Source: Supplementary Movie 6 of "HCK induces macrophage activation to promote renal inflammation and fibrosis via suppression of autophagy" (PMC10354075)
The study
The authors knock out or inhibit HCK (hematopoietic cell kinase, a SRC-family kinase) in mouse macrophages and in mice with kidney injury, and test how this affects macrophage behaviour and renal inflammation and fibrosis.

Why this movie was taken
It is one of 12 movies of bone marrow-derived macrophages embedded in Matrigel (1-4 wild type, 5-8 HCK knockout, 9-12 inhibitor-treated); by this numbering, it shows HCK-knockout cells. No fluorescent marker is described. Frames are projected z-stacks (30 µm steps), shown as 8-bit thresholded images: dark outlines or specks on white. Circles are objects detected by the TrackMate software, each taken as one cell; coloured lines appear to be their tracks. Single panel. Images were taken every 3 min for 10 h; the first 15 were removed for analysis, which fits the 185 frames here (about 9.2 h). No printed clock or scale bar.

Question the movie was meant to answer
How do macrophages lacking HCK move within a 3D matrix, and at what velocity, for comparison with the other groups?

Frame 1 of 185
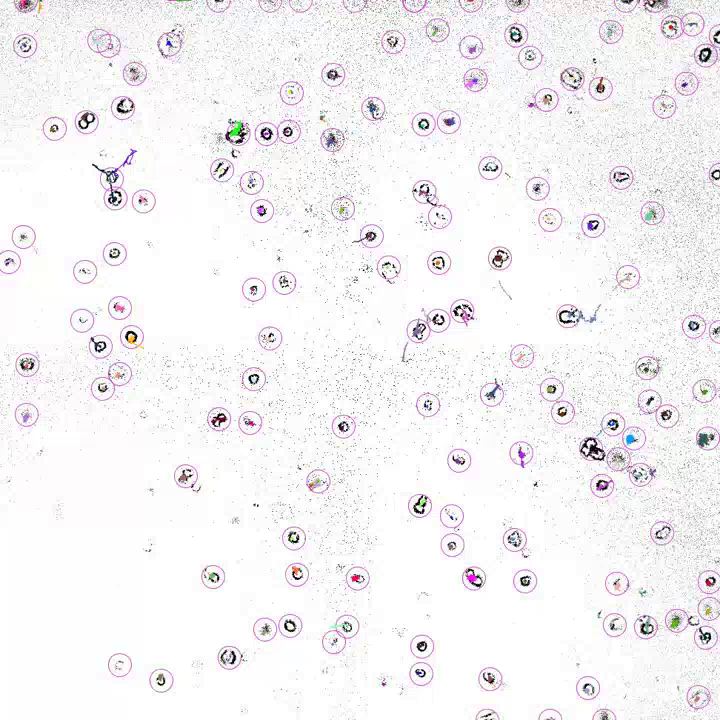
Bone marrow-derived macrophages lacking HCK sit dispersed in Matrigel, a laminin- and collagen IV-rich gel resembling basement membrane. To travel through such a matrix, a macrophage must extend actin-driven protrusions, grip or squeeze past the fibres, and pull its body and nucleus forward; in dense gels, work on other macrophages shows that it also digests a path with proteases released at podosomes. HCK, a SRC-family kinase, relays integrin and other surface-receptor signals to this actin and podosome machinery. In earlier work, macrophages without it were poorer at this protease-dependent, mesenchymal mode of 3D migration but not at the amoeboid mode (PMC4594015). Relatives such as LYN and FGR may partly compensate; HCK and FGR are known to overlap in macrophages (PMC4599235). The experiment therefore asks how much motility remains without HCK.

At this moment most cells are single and compact, their edges thresholded into small closed rings, which suggests rounded bodies without long protrusions. A few touch in pairs or small clusters. The tracks are already drawn, so they probably show whole paths rather than past movement: most are tangled within about one cell diameter, suggesting cells that probe or jiggle in place, while a few reach several diameters, suggesting that some knockout cells can still translocate. Projection hides movement in depth, and faint, speckled objects may be out-of-focus cells or background, so rounding alone cannot tell resting from dying cells.

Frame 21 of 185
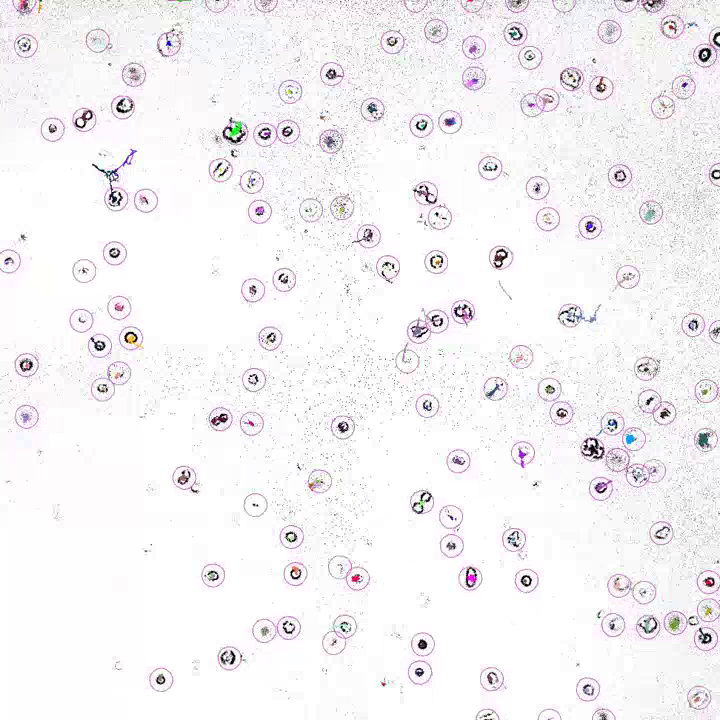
Over this first hour the knockout macrophages mostly hold their places in the gel: nearly every well-outlined cell, and the spacing between neighbours, shifts by much less than a cell diameter. They are not inert, because several change outline. One elongated body in the lower centre has become two touching rounded lobes, and a cell below it remains elongated while its long axis turns. Such reshaping without net advance suggests that the cortical actin and myosin still work, but that force is not being converted into traction or a passable path, as would be expected if adhesion or podosome signalling were weak. A wild-type comparison is needed to attribute this to HCK loss. The two lobes could be cytokinesis, one constricted cell, or two neighbours resolved by rotation.

The long tracks have not grown, supporting the reading that they show whole paths. Faint objects gain and lose their circles between frames, so those are probably detection changes rather than cells arriving or dying.

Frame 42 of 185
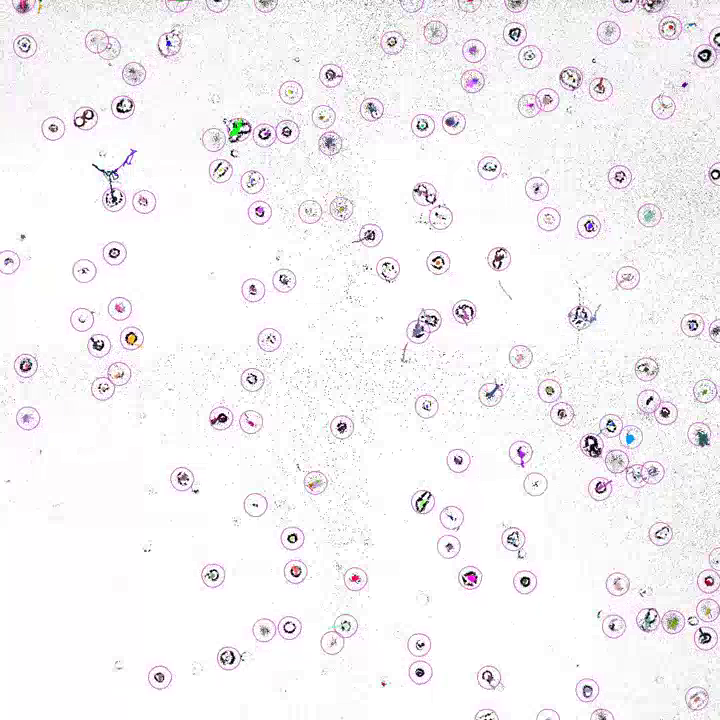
Over this second hour most HCK-knockout macrophages again change shape far more than position, but one of them sends out the first long process of the recording. This cell, right of centre, slips about half a cell diameter along its drawn path in roughly 25 minutes around the middle of the hour. As it does so, a thin double-edged process grows from its body, roughly at right angles to the step, and is about two cell diameters long by the end. It probably reflects actin-driven extension along a weak plane in the gel, and suggests that long protrusions do not strictly need HCK, perhaps because LYN or FGR substitute. The body has not followed the process, so protrusion and displacement are not yet coupled.

Elsewhere the two touching lobes in the lower centre draw back into one elongated outline, which makes the cytokinesis suggested earlier less likely. One cell that constricted and relaxed, or two neighbours turning against each other, fits better. The elongated cell below them rounds up early and stays rounded, and the multilobed cluster to the right becomes narrower. These changes probably reflect continuing actomyosin contraction without stable grip on the gel. Faint new or lost circles still look like detection changes.

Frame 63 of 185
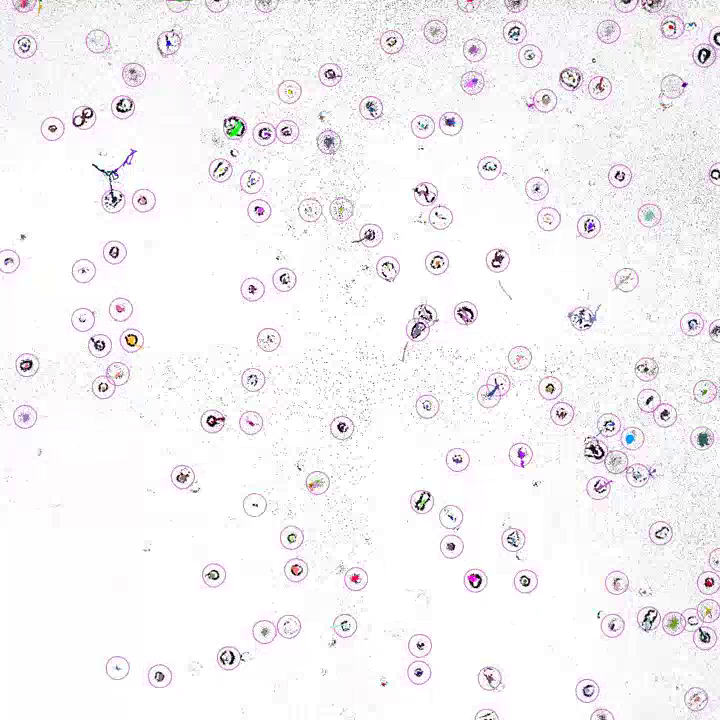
Into the third hour, the HCK-knockout macrophages still spend their activity on deforming rather than travelling. The right-of-centre cell keeps its long, thin process for about 40 minutes, after which the process shortens or fades from focus while the body edges only slightly along its own path in another direction. The protrusion therefore did not become a route for the body, as expected if it failed to anchor in the gel or met no passable gap.

The lower-centre cell that had drawn into one outline pinches into two lobes again without separating, which further weakens cytokinesis and fits either repeated cortical contraction or two attached neighbours shifting. The large cell in the upper left repeatedly reshapes its irregular outline and ends compact and round, nearly where it began, as if its extensions are not holding the gel.

One cell left of centre moves differently: it barely shifts for most of the hour, then advances about half a cell diameter along its drawn path near the end. Such a step could reflect a body freed from an adhesion or squeezed through a gap, so HCK loss does not abolish propulsion.

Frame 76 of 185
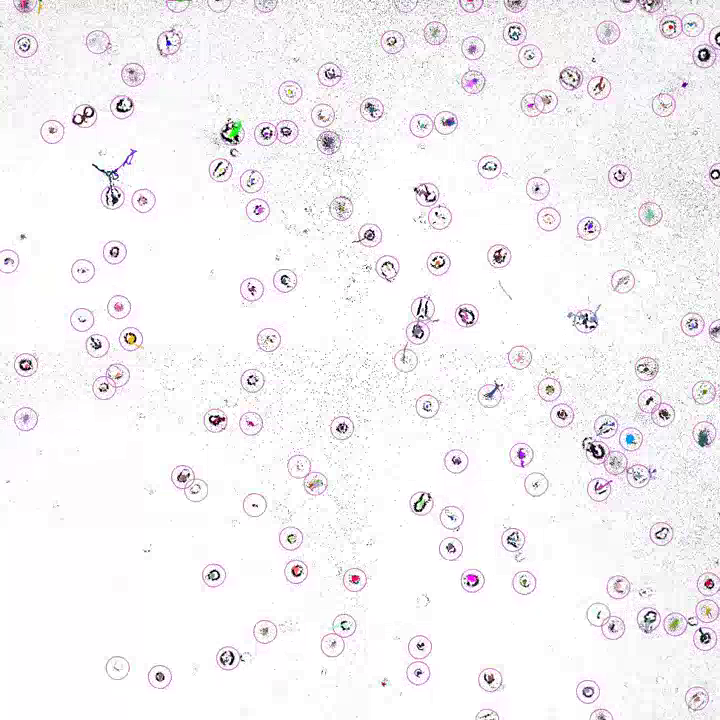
Over these roughly 40 minutes, the HCK-knockout macrophages keep remodelling their shape with little net travel. In the touching pair just right of centre, the upper cell goes from an irregular, rounded outline to a wedge within the first few minutes, then a narrow, elongated form, while its lower neighbour stays compact and nearly in place. Such stretching suggests that the cell can polarise without HCK, perhaps through other SRC-family kinases, but its body has not followed; being squeezed into a gap in the gel would look similar.

The large upper-left cell leaves its compact state, becoming irregular and shifting slightly without getting clear of its old position. The left-of-centre cell that had just stepped forward drifts back by about a quarter of its diameter, so that advance was not secured, as expected if the new position was weakly gripped or the stretched matrix recoiled.

A faint detection repeatedly appears and vanishes at the far end of the pair's long track while both cells stay put. It does not move, so it is probably specks rather than a travelling cell, and neither cell has yet used that path.

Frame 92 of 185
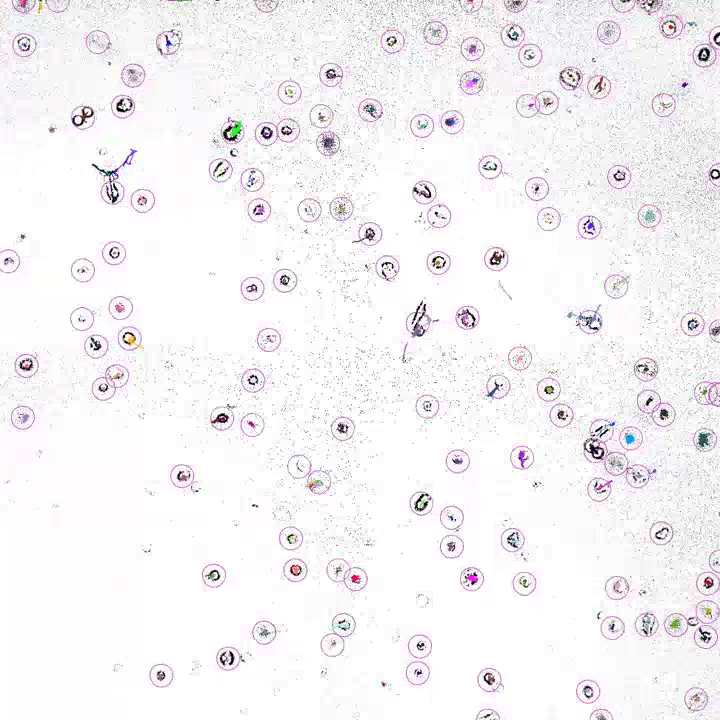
The HCK-knockout macrophages are still mostly anchored over these 48 minutes, and the clearest change is again in shape and contact. In the pair just right of centre, the upper cell stays stretched and tilts until its tip reaches its compact neighbour. In the last quarter hour the two outlines run together into one long teardrop. Overlap in projection or closer adhesion is more likely than fusion, but a single cell with a rounded body and a long extension now also fits. The software mostly counts them as one object from then, so its recentred position would register as a step that neither cell took.

In the lower-right cluster a separate elongated neighbour moves about a third to half of a cell diameter toward the larger, multilobed body, so directed movement toward another cell remains possible without HCK.

The cell left of centre that had stepped away earlier stays put for most of the interval, then slips back by roughly a third to half of its diameter in the last quarter hour, close to where it stood before. Propulsion without HCK is therefore intermittent and reversible here, perhaps because adhesions give way or the gel recoils, though wild-type cells might do the same.

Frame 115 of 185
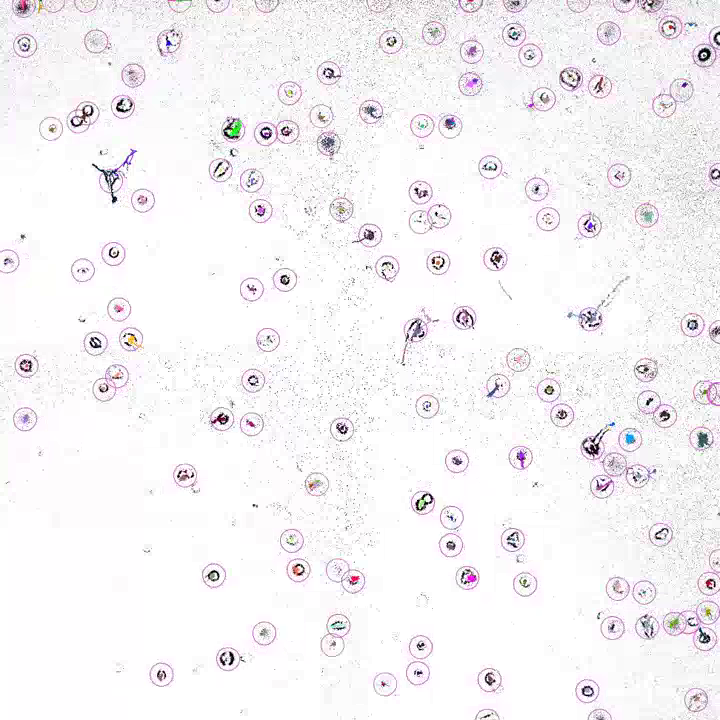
The HCK-knockout macrophages show their clearest polarity so far, in a few cells that stretch and begin to slide, while most neighbours stay anchored. In the teardrop just right of centre, the stretched upper part shortens on its old side over the second half of this 69-minute interval, while its paired edges appear on the opposite side of the compact body. The rounded outline of the neighbour remains between them. That fits an elongated cell sliding over or under a compact one better than one cell drawing in a tail.

The stretched cell in the upper left narrows to a teardrop with a tapered rear and advances about two-thirds of a diameter along its path, its fastest movement so far, as expected if the front holds and the rear is pulled in by contraction. In the lower-right cluster, the elongated neighbour's outline joins that of the larger body early in the interval and stays joined, so contact or overlap has become closer.

The lower-centre cell still shows two lobes without dividing. Polarisation and forward sliding therefore do not strictly require HCK, but few cells achieve them here.

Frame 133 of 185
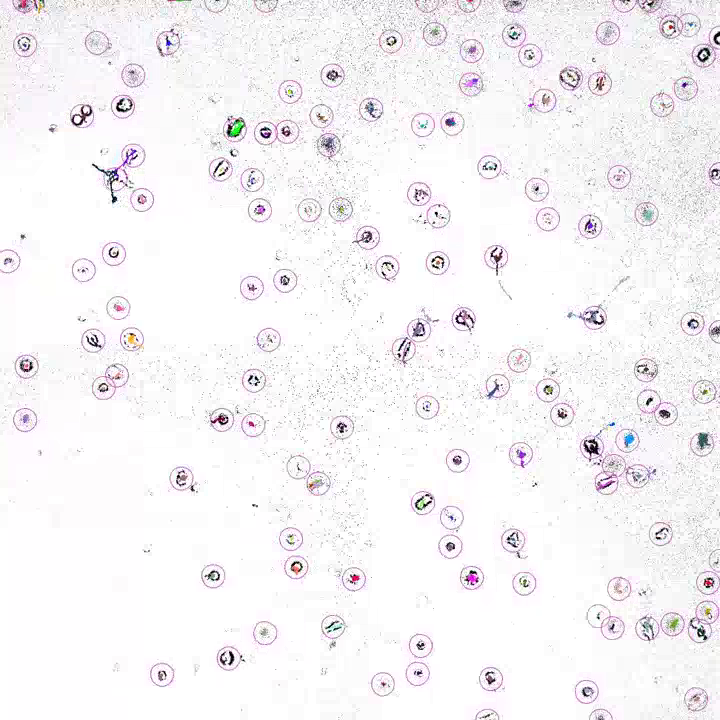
An elongated HCK-knockout macrophage makes one of the clearest advances so far, sliding past a compact neighbour. In the teardrop just right of centre, an outline lengthens toward the drawn path below within about 20 minutes. By the end it is a separate narrow body about one diameter along that path, while the compact cell stays behind. The long track here therefore records real migration at least in part. The cell may be squeezing through a weak plane in the gel or following its neighbour's surface, with other SRC-family kinases supporting protrusion and contraction.

In the upper left, a second body becomes distinct beside the cell that had been advancing. It moves outward along a separate branch of the drawn paths and ends nearly two diameters away, while the first holds still. It could be a cell coming into focus, one that had lain overlapped, or a daughter.

In the lower-right cluster, the joined extension disappears within about 20 minutes and specks appear on the cluster's far side, so the neighbour probably slid over the larger body rather than withdrew.

Up and right of the central pair, a rounded outline gains a narrow process pointing toward its drawn path; this could be a protrusion or a second cell emerging. Most others stay anchored, so polarised movement without HCK is possible but uncommon here.

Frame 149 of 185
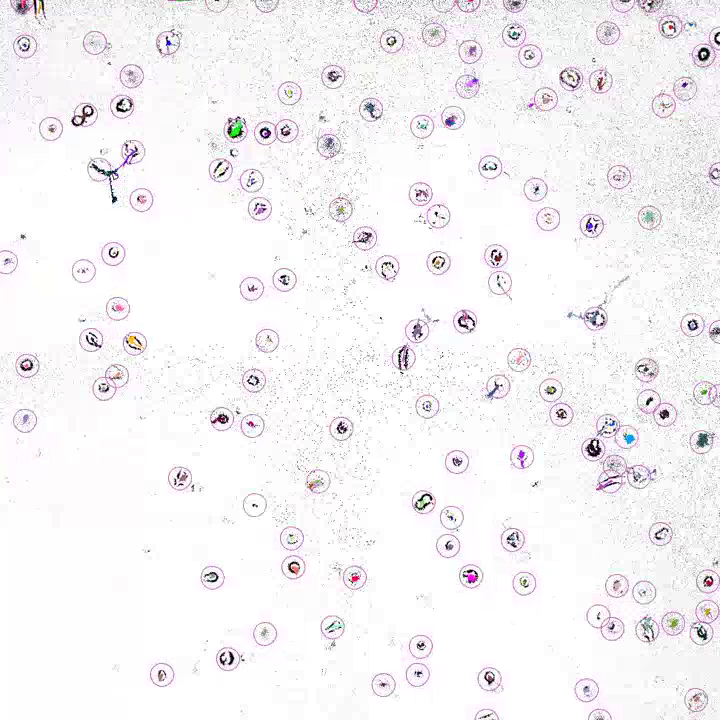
Several HCK-knockout macrophages advance or separate in this 48-minute interval, although most neighbours still hold station. Right of centre, the narrow process lengthens for about half an hour and then parts from the compact body, leaving a separate elongated cell about a diameter along the drawn path. Two overlapping cells pulling apart fits best, since the body there looked two-lobed in the first hours, although division cannot be excluded.

In the lower-right cluster, the elongated neighbour that had merged with the larger body reappears on the side it came from and stands clear again, close to its position about an hour before the merger. It has therefore moved onto the cluster and back, which argues for reversible contact rather than a new cell.

In the upper left, one cell moves nearly a diameter along its path, mostly late, while its former companion holds its place at the far end of the other branch, so the two are now well apart. The pair just right of centre drifts further apart as the narrow cell continues for about half a diameter.

Most movers look elongated, so sustained polarity, perhaps supported by LYN or FGR, may limit travel more than force does. Repeated contacts and partings also suggest that cells use neighbours or already opened gaps as tracks.

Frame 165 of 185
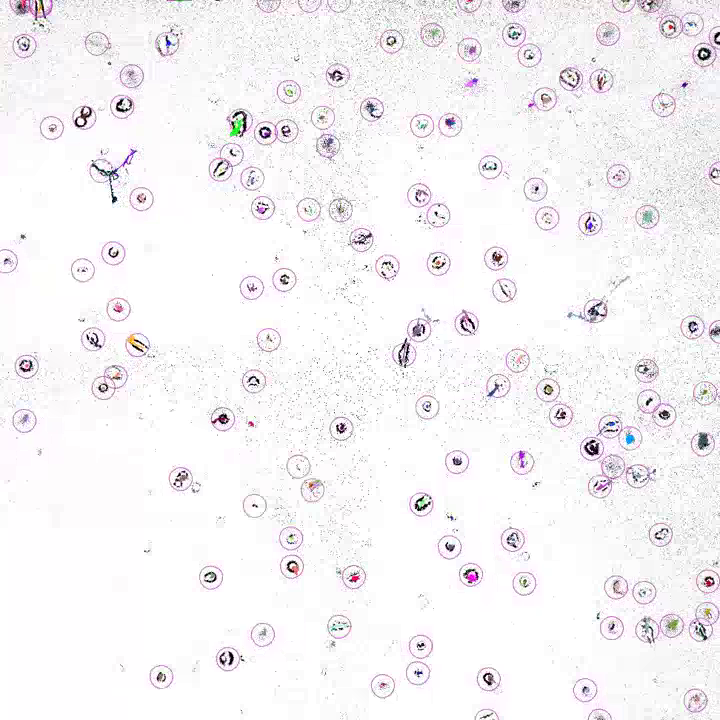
Several HCK-knockout macrophages reverse course over these 48 minutes. In the upper left, the cell at the far end of its path comes back about two diameters to the branch point within roughly 40 minutes, one of the fastest journeys here, then becomes so faint that it is no longer detected. Its companion moves about half a diameter further out on its own branch and then begins to return. Going back along a path already opened would need less force or digestion than making a new one, which could explain the speed; attraction by a neighbour is another possibility.

The lower-right cell that had been stretched shortens and moves most of a diameter back toward where it stood earlier. The narrow cell of the pair just right of centre stops advancing and comes back slightly, its tip pointing at its compact neighbour.

Not all movement reverses: up and right of that pair, the newly separated cell becomes a clear spindle and advances by more than half a cell diameter along its path, while the compact cell it left stays behind. The large cell in the upper left stretches into an oval within about 25 minutes and holds it, shifting only about a third of its diameter. Without HCK these cells can build an axis and propel themselves, but direction is poorly kept.

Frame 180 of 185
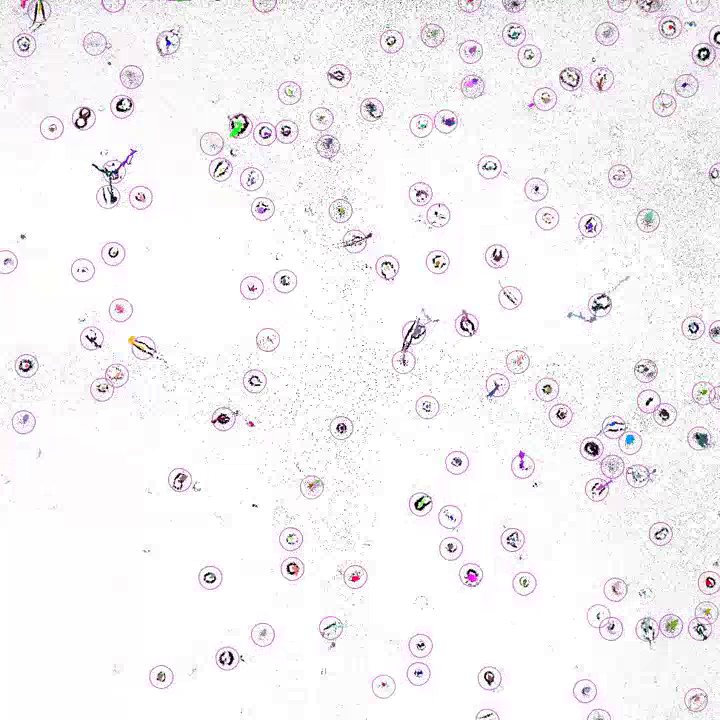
Without HCK, the macrophages still polarise, but movement over these 45 minutes can undo itself. In the upper left, the faint cell that had come back to the branch point reappears and crosses the gap between two neighbours, covering about two diameters. It ends as a spindle near where the other cell of this pair had rested for the first hours. As it passes, the neighbour on one side briefly extends a short process toward it. The companion also returns about a diameter along its own branch, so both have come back from separate excursions, probably having exchanged places.

Just right of centre, the separated pair comes back together within about 15 minutes. By the end their outlines form one long body, broad beside the compact neighbour and tapering to a thin end where the narrow cell had been. That cell probably retreated along the path it had opened or over its neighbour's surface. Such reversals add to measured speed but little to net displacement.

Some cells do progress. The spindle up and right of the pair slips about a third of its length, mostly in the first half hour. Left of centre, a cell lengthens with a thin process ahead of its body, which advances only about a quarter diameter, and a cell above centre stretches into a spindle. The large upper-left cell shortens from its oval toward a compact shape. Most neighbours remain in place.

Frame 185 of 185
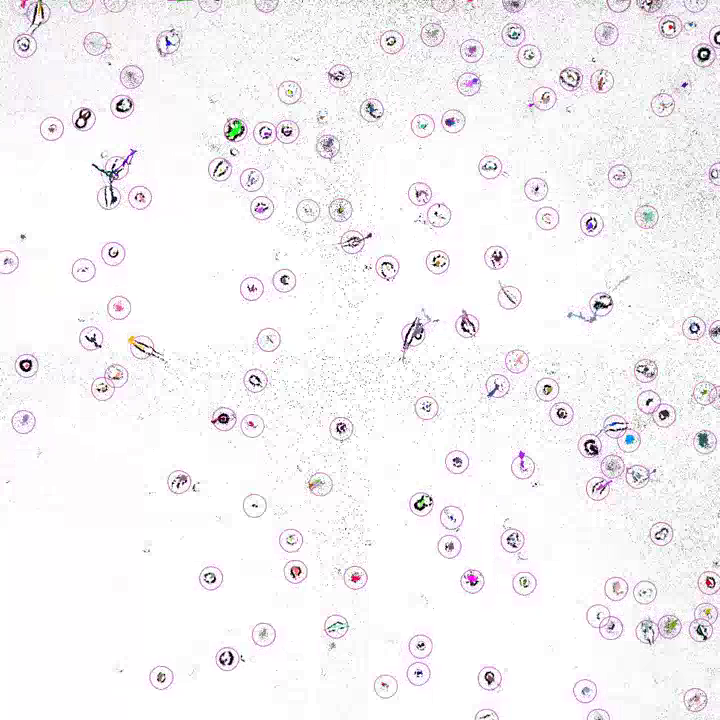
Over the last 15 minutes, most HCK-knockout macrophages hold their places in the gel, and the small movements that do occur are again mostly returns. The large upper-left cell slides back about a third of its diameter while staying compact, close to where it stood before it stretched, so slow displacement here does not need an elongated axis. It may be pushing with cortical contraction or blebs rather than gripping, though a stretched gel recoiling around it would look similar. An oval cell near the lower edge likewise shifts about a quarter of its diameter back the way it had come.

The spindle newly settled in the upper left keeps its shape and place. The rejoined pair just right of centre keeps its long, tapered outline without further retreat. A detection at its thin end comes and goes while the outline stays put, so that flicker could add false steps to the velocity.

Without HCK, macrophages in this movie reshape, polarise and occasionally travel, but seldom for long in one direction. Weak grip or matrix digestion remains a plausible limit, but only the wild-type movies can show whether this is a defect.

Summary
Macrophages move through Matrigel by polarising actin protrusions, gripping or squeezing past the matrix, and contracting the rear. HCK normally feeds integrin signals into this machinery. Without it, most cells here barely left their starting places in 9.2 h while changing shape: of 113 cells followed almost throughout, about nine in ten ended within half a cell diameter of where they began. For the first 3 h they were mainly compact, rounded or two-lobed, with small steps that were sometimes taken back; one cell held out a process about two diameters long at 1.6–2.8 h, then lost it. From about 3.3 h a few stretched. From about 5 h several slid past or away from neighbours, and between 6 and 9 h a pair in the upper left made excursions of one to three diameters and returned. The pair just right of centre parted and rejoined. Propulsion, polarity and protrusion therefore persist without HCK, perhaps through LYN or FGR. Sustained net travel was rare. Poor grip, little matrix digestion or short-lived direction could each explain this, as could the gel itself.

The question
Partly answered. HCK-knockout macrophages in this gel mostly reshape in place, and a minority migrate in intermittent, often reversible steps. Comparing frames 1 and 185 shows how little most cells were displaced; one cell right of centre advanced about two diameters over the whole movie. Velocity cannot be read reliably: there is no scale bar, projection hides movement in depth, and merged outlines or flickering detections can add false steps or break tracks. In two wild-type movies (1 and 2) followed in the same way, most cells also barely moved. If the scale is the same, about 15% and 5% of wild-type cells shifted by more than about half a cell diameter, against 11% here and 12% in another knockout movie. General immobility therefore cannot be put down to HCK loss; any defect must lie in the moving minority or in frame-to-frame speed and needs all the movies. Earlier work found that HCK loss reduces mesenchymal but not amoeboid macrophage migration (PMC4594015), so migration mode would be worth scoring.

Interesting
First, several cells that began as compact rings ended as spindles, for example one left of centre, one above centre and one in the lower-right cluster. Knockout cells may polarise slowly while adapting to, or digesting, the gel. Confidence is good for these cells but low for the population, because a simple measure of outline elongation across the field hardly changed. Labelled actin, a fluorogenic matrix and protease inhibitors would test the cause.

Second, movement reverses. In the upper left, one cell came back about two diameters along its outward path between 7.4 and 8.2 h, then crossed to where its companion had started, while the companion returned from another branch. Cells may reuse opened paths or be drawn back by contacts or signals. Confidence in the returns is good; in the exchange of places, moderate, because the cell faded briefly. Sparse two-colour labelling and matrix imaging would distinguish these.

Third, some two-lobed bodies never visibly separate: one in the upper left resembles a figure of eight in most frames shown, and one in the lower centre repeatedly pinches. They could be adherent pairs, binucleate cells or stalled divisions. Another two-lobed body, right of centre, later gave rise to two separate cells, which favours adherent or overlapping pairs. Confidence in their persistence is good, in their identity low. Nuclear and membrane labels, compared with wild type, would decide.

